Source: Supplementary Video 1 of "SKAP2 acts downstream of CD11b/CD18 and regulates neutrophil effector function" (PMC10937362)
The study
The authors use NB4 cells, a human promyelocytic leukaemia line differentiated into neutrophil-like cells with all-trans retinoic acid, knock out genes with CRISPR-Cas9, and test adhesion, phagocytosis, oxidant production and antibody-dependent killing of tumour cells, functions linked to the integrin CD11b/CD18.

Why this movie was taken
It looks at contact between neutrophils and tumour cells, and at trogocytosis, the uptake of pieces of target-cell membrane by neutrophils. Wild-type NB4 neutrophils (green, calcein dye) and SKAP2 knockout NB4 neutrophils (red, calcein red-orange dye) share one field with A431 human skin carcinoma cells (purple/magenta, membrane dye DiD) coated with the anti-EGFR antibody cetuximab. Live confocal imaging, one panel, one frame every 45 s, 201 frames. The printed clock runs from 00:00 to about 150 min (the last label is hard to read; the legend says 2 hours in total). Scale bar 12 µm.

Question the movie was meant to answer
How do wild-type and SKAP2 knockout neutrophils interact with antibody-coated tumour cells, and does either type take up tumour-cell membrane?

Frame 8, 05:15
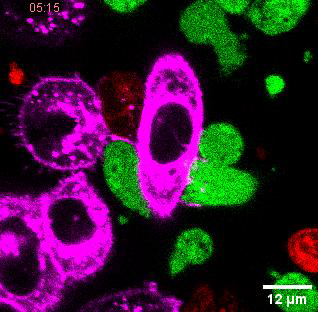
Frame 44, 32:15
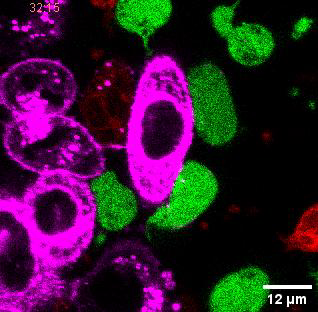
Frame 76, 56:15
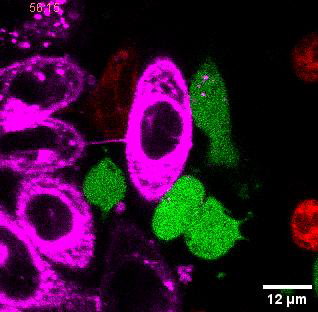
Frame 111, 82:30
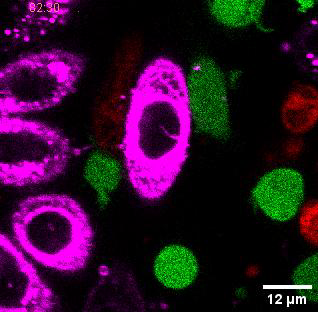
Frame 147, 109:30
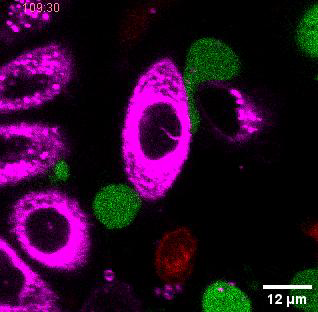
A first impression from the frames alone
A wild-type neutrophil repeatedly sends thin processes toward the fibre and its vesicle without swallowing it. Seen: thin calcein processes point up toward the fibre at 46:30, 51:00 and 56:15. At 63:45 two horn-like processes rise from the rounded body, one reaching close to the DiD ring. Processes reach toward the fibre again at 72:45 and 81:00-82:30. The ring stays outside and the fibre persists. Inference: the cell may sense antibody-coated membrane on the fibre, yet a small vesicle on a thin fibre may give too few Fc contacts for engulfment, or the cell may be nibbling it, which could explain the shrinkage.

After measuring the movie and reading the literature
Neutrophil processes show no lasting aim at fibre
One wild-type neutrophil wedged between tumour cells puts out thin processes, 13 of 27 toward a membrane thread joining two tumour cells and 12 of 27 the opposite way, so there is no clear sign over the whole period that it aims at the thread, and no visible uptake of membrane from it.

A wild-type neutrophil sits in a narrow space between three tumour cells, below a DiD-labelled thread joining two of them. The first reader saw it reach toward this thread repeatedly and proposed that it senses, or nibbles, antibody-coated membrane. Tests of cause are missing: no antibody-free movie, no z-stack, no second such cell.

The processes are real, at frames 69-72, 76-78, 86, 97-98, 105, 109 and 111. Of 12 tips measured, three reach or cross the thread, four stop 1-2 um short and five stop more than 3 um short, including the horns at frame 86.

A lasting aim is not shown. In 49 frames I compared processes with the directions left free by neighbours. At the central setting 13 of 27 pointed toward the thread and 12 of 27 the opposite way, through the lower gap (9.5 and 8.0 expected). Given the two gaps, thread-ward preference had p = 0.67, and 0.37-0.87 across nine settings. Some results go the other way. Thread-ward processes exceed the free-edge expectation in all nine settings, clearly in four, although opposite ones exceed it too. Frames 63-90 favour the thread 10 to 4; frames 91-111 reverse to 3 against 8. An early, passing preference, or persistent cell polarity, is possible. The cell is not unusually active: 46% of its frames have a process, against 56% for other green cells, which have more free edge.

The nibbling idea rests on a shrinking vesicle, and that history is different. The first ring holds 3.6-3.8 um in seven of seven frames, 87-93. A second vesicle appears at frame 93. At frame 94 the first, close to the neutrophil, measures 2.6 um and has lost half its signal; it is unseen at 95-96, when most of the thread is out of focus. The second later falls from about 3.1 to 2.6 um. Focus or membrane loss could explain either change. Bright DiD was inside the neutrophil in 0 of 49 frames, while the same measure finds it in 62 of 149 cell-frames of other green cells. Dim or rim uptake is not excluded.

So the contacts are seen; chance contact through an open gap is an inference, about 70% likely. The paper reports adhesion and trogocytosis here, not the thread or processes. Fig. 4B shows thin extensions on NB4 cells with no tumour cell present. Exploratory protrusions are known in neutrophil-like cells (PMC5614560), and touch without engulfment in another cell (PMC6032007). The other two movies contain no tumour cells. Z-stacks, an antibody-free control and many confined cells with and without a thread would decide it.

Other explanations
1. Fc-receptor sensing of the coated fibre without engulfment (first reader). For: early 10 v 4, tip contacts in 3 of 12, fibre-ward excess over free edge. Against: equal opposite count overall, reversal later, 5 of 12 tips stop over 3 um short. Needs an antibody-free control, not available. About 15%.
2. Nibbling that shrinks the vesicle. For: small overlap at frame 94, when the first ring loses half its signal 11 px from the cell edge; second vesicle declines after touching the cell at 100-102. Against: constant size for seven frames before, replacement by a second vesicle, focus change, 0 of 49 frames with DiD inside. Uptake below the detection limit not excluded. About 7%.
3. The neutrophil pushes or drags the vesicle (could coexist). For: both move right at 99-103. Against: jitter-corrected frame-to-frame coupling only rho = 0.43, p = 0.08, n = 18; the cell leaps 20 px at 94-95 without the vesicle. About 5%.
4. Contacts are only overlap within optical-slice thickness. Process and fibre are visible together at 97, 98 and 109, but a single slice cannot settle it. About 3% as the sole explanation of an apparent contact pattern.

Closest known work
Nearest: PMC5614560 (passages opened), neutrophil-like HL-60 cells make free-standing protrusions proposed to explore surroundings; many collapse into filopodia-like strands. Same: transient exploratory protrusions in a similar cell line. Left as new: only the setting, one cell beside a tumour-to-tumour fibre.
PMC6032007 (passages opened): thin processes of RBL-2H3 cells expressing a fish receptor capture beads and retract, often without engulfment. Differs: cell, receptor, real capture.
PMC10742634 (passages opened): neutrophil trogocytosis of A431 cells in a similar DiD assay; passages read do not discuss fibres.
PMC11035862 (passages opened): vesicle-like structures in nanotube swellings. Differs: no neutrophils.
PMC9220880 (opening of abstract only): antibody-dependent mast cell nanotubes to tumour cells; differs, the immune cell takes part in the tube.
Seven searches showed no paper on neutrophils probing a tumour-to-tumour fibre; the search covers titles and abstracts only.

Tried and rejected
Stricter tracker (loses the cell in seven frames of 63-111) replaced by one that keeps it in 49 of 49. Simple resampling gave p = 0.09 for fibre-ward excess over an even spread, but it treats frames as independent; block resampling used instead. Raw vesicle-neutrophil correlation (level rho 0.86 and 0.69) rejected as evidence of dragging: vesicle steps follow tumour-cell frame jitter too (rho 0.95 and 0.77); weak after correction. Duplicated frames: none. Fibre visibility varies strongly, so disappearance is not proof of breakage or uptake.

